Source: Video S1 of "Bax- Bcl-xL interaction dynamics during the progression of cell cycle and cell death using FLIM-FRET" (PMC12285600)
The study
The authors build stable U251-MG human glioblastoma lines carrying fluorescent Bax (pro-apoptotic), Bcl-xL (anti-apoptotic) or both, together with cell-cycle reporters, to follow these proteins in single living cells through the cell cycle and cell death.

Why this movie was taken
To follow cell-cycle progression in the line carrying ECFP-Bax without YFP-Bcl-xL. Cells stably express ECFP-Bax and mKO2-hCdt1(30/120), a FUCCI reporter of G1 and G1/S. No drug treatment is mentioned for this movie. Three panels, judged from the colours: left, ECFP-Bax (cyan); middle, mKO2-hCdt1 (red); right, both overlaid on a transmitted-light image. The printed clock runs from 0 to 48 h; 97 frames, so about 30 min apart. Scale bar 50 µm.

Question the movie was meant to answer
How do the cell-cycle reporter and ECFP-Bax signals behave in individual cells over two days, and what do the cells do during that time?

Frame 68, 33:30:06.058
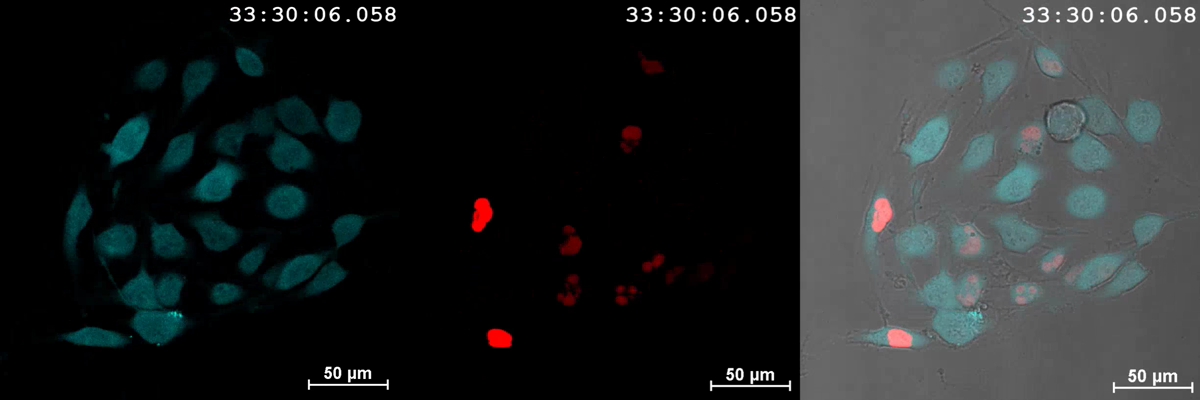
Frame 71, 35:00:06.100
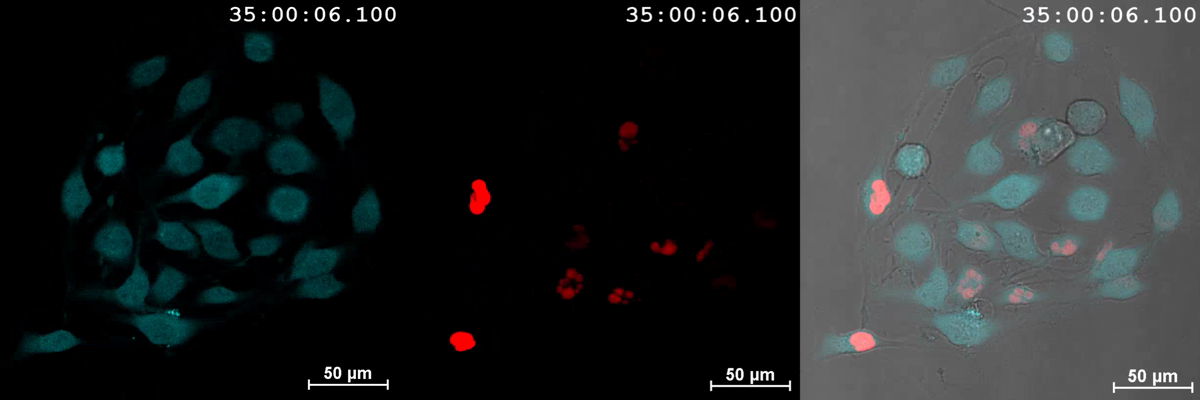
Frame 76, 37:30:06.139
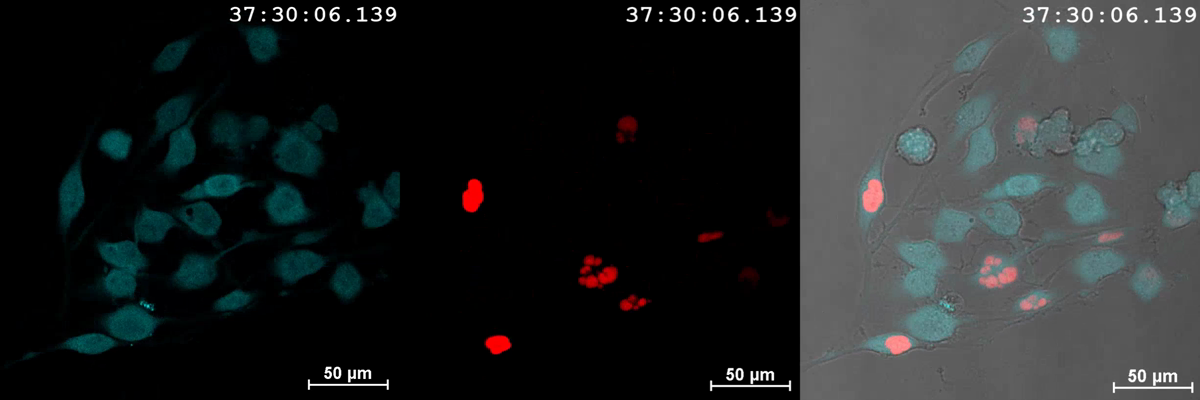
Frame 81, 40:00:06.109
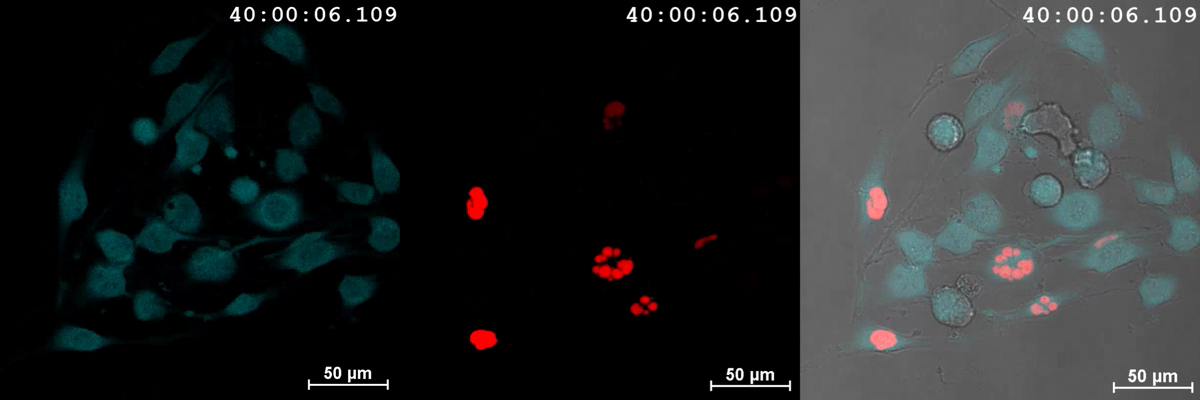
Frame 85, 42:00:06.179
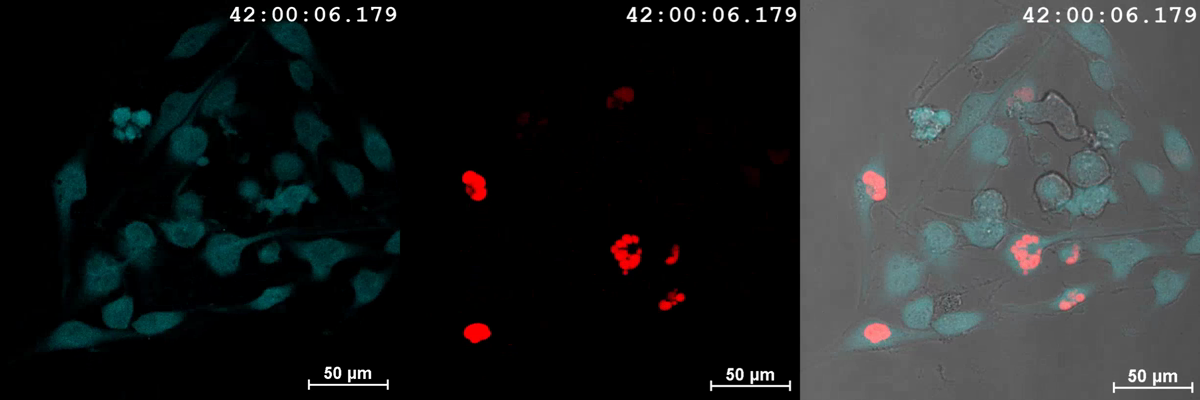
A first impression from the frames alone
Two multipolar daughters apparently rejoin into one multinucleate cell hours after separating. A ring of small nuclei and a separate multi-lobed nucleus are apart at 35:30. They touch at 37–37:30 and form one ring within a shared Bax outline by about 40 h. They then travel together. Late regression through a persisting bridge, about 7 h after the split, could partly undo an unequal chromosome partition. Cell–cell fusion or simple overlap are alternatives.

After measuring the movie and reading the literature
Two sister cells rejoin seven hours after division
In one abnormal four-way division of a human brain tumour cell, two of the daughters moved well apart and then, about seven hours after dividing, appeared to flow back together into one cell that held both sets of nuclei until filming ended eleven hours later.

This is one event, and the decisive tests (membrane marker, 3D, label mixing) cannot be run on it. In U251 cells carrying ECFP-Bax, with no drug mentioned, a cell rounds at 28 h and divides at 29:30 into lobes, seen by 31 h as four daughters. A holds a ring of small nuclei, B a lobed nucleus, C several small nuclei, and D is a thin spindle.

By 35:00 A and B are about 63 µm apart with almost no Bax signal between them. At 35:30 a continuous process joins them. B's nucleus moves down it, the cytoplasm broadens to full cell brightness, and by 37:00 the nuclei touch. If one cell merely covered the other, signal should be hidden. Instead nuclear area (761-782 px before, 809 after), Bax footprint (1190 to 1158 px) and summed Bax signal (552 to 564) roughly add. The joined cell then moves about 61 µm as a unit to the end, while C stays separate.

Two contacts warn against trusting a shared outline: A and C at 31:30-32:00, and a bipolar sister pair at 17:30, looked joined but parted within an hour. The A-B union differs in lasting eleven hours, so I accept it.

How it happened is inferred. I favour a connection never cut. A normal pair here keeps a visible strand for hours, and strands meet at a node among these daughters. Against this, no A-B bridge is visible just before 35:30, so new fusion of fully separated sisters stays open. Any repair of an unequal chromosome split is untested.

Of two multipolar divisions followed in this movie, one shows late rejoining after separation. In the other about three of five touching lobes seem to coalesce. Of three bipolar pairs viewed closely, none rejoined. In one other movie, of the line carrying both proteins, touching daughters also coalesced. These numbers give no rate and say nothing about Bax.

The paper's text, the video caption and the figures I opened do not report this. The biology is known: Cortez and colleagues filmed sisters rejoining 4-16 h into cytokinesis, including after multipolar divisions and sometimes after the bridge seemed resolved. Related accounts exist for Hodgkin lymphoma cells and spontaneous tripolar divisions. What remains is a clear glioblastoma example without fibre treatment, with unusually wide separation first: modest interest.

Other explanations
1) Fusion after complete cutting, by a new protrusion (about 30%). For: no bridge seen at frames 68-71; at frame 71 B carries a short pointed tail before the span is complete. Against: a gap of tens of µm closes in one 30-min step between sisters. Non-sister contacts were not counted, so rarity of ordinary fusion here is not established.
2) Overlap or close apposition (about 10%). For: single plane, no membrane marker; A-C and a bipolar pair each looked joined for 1-2 frames and then parted. Against: those contacts were brief, this one lasts about 23 frames over 61 µm; areas add; a boundary is visible between A and its left neighbour at frames 66-68 but not between A and B.
3) Engulfment of B by A (about 2%). Against: no vacuole or rim seen around B's nucleus, which joins the ring.
4) Tracking error, drift or splice (about 1%). Against: every 30-min frame was viewed and neighbour C is continuous.

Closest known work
Nearest: PMC4891019 (Cortez 2016; opened). Time-lapse of RPE-1 and LC-HK2 cells with chrysotile: cells regress 4-16 h into cytokinesis, one after 7 h; multipolar divisions into 2-4 daughters are often followed by fusion into multinucleate cells; sometimes the bridge seemed resolved and daughters approached or sent protrusions and fused. Same sequence and timing. Left as new: no fibre treatment, glioblastoma cells, and wide separation of two of four multipolar sisters before rejoining.
PMC5432067 (passages opened), citing Rengstl 2013 (PNAS, not opened): giant Reed-Sternberg cells form by incomplete cytokinesis and re-fusion of tethered sisters. Same idea; lymphoma.
PMC13325660 (CIN-seq; passages opened): spontaneous tripolar divisions; nuclei merging into one cell within 12 h scored as cytokinesis failure. Same kind without drug; different cells.
PMC6721694 (passages opened): cancer cell pairs fuse spontaneously at about 0.2-0.4%, more after heat; not late rejoining of multipolar sisters.

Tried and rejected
Reporter brightness as a mixing test: sisters too similar beforehand. Cyan continuity as proof of fusion: fails, A-C at frames 64-65 and a bipolar pair at frame 36 looked joined and then parted. Search for an A-B bridge under strong gain before frame 72: none at frames 68-71. Lost nuclear area as a sign of overlap: not found. Bax footprint at threshold 20 in frames 72-73: discarded, cells merge with neighbours. Rejoining as a general habit of sisters: not supported, 0 of 3 bipolar pairs. My first draft said no non-sister contact fused; these were not counted, so that claim is dropped.

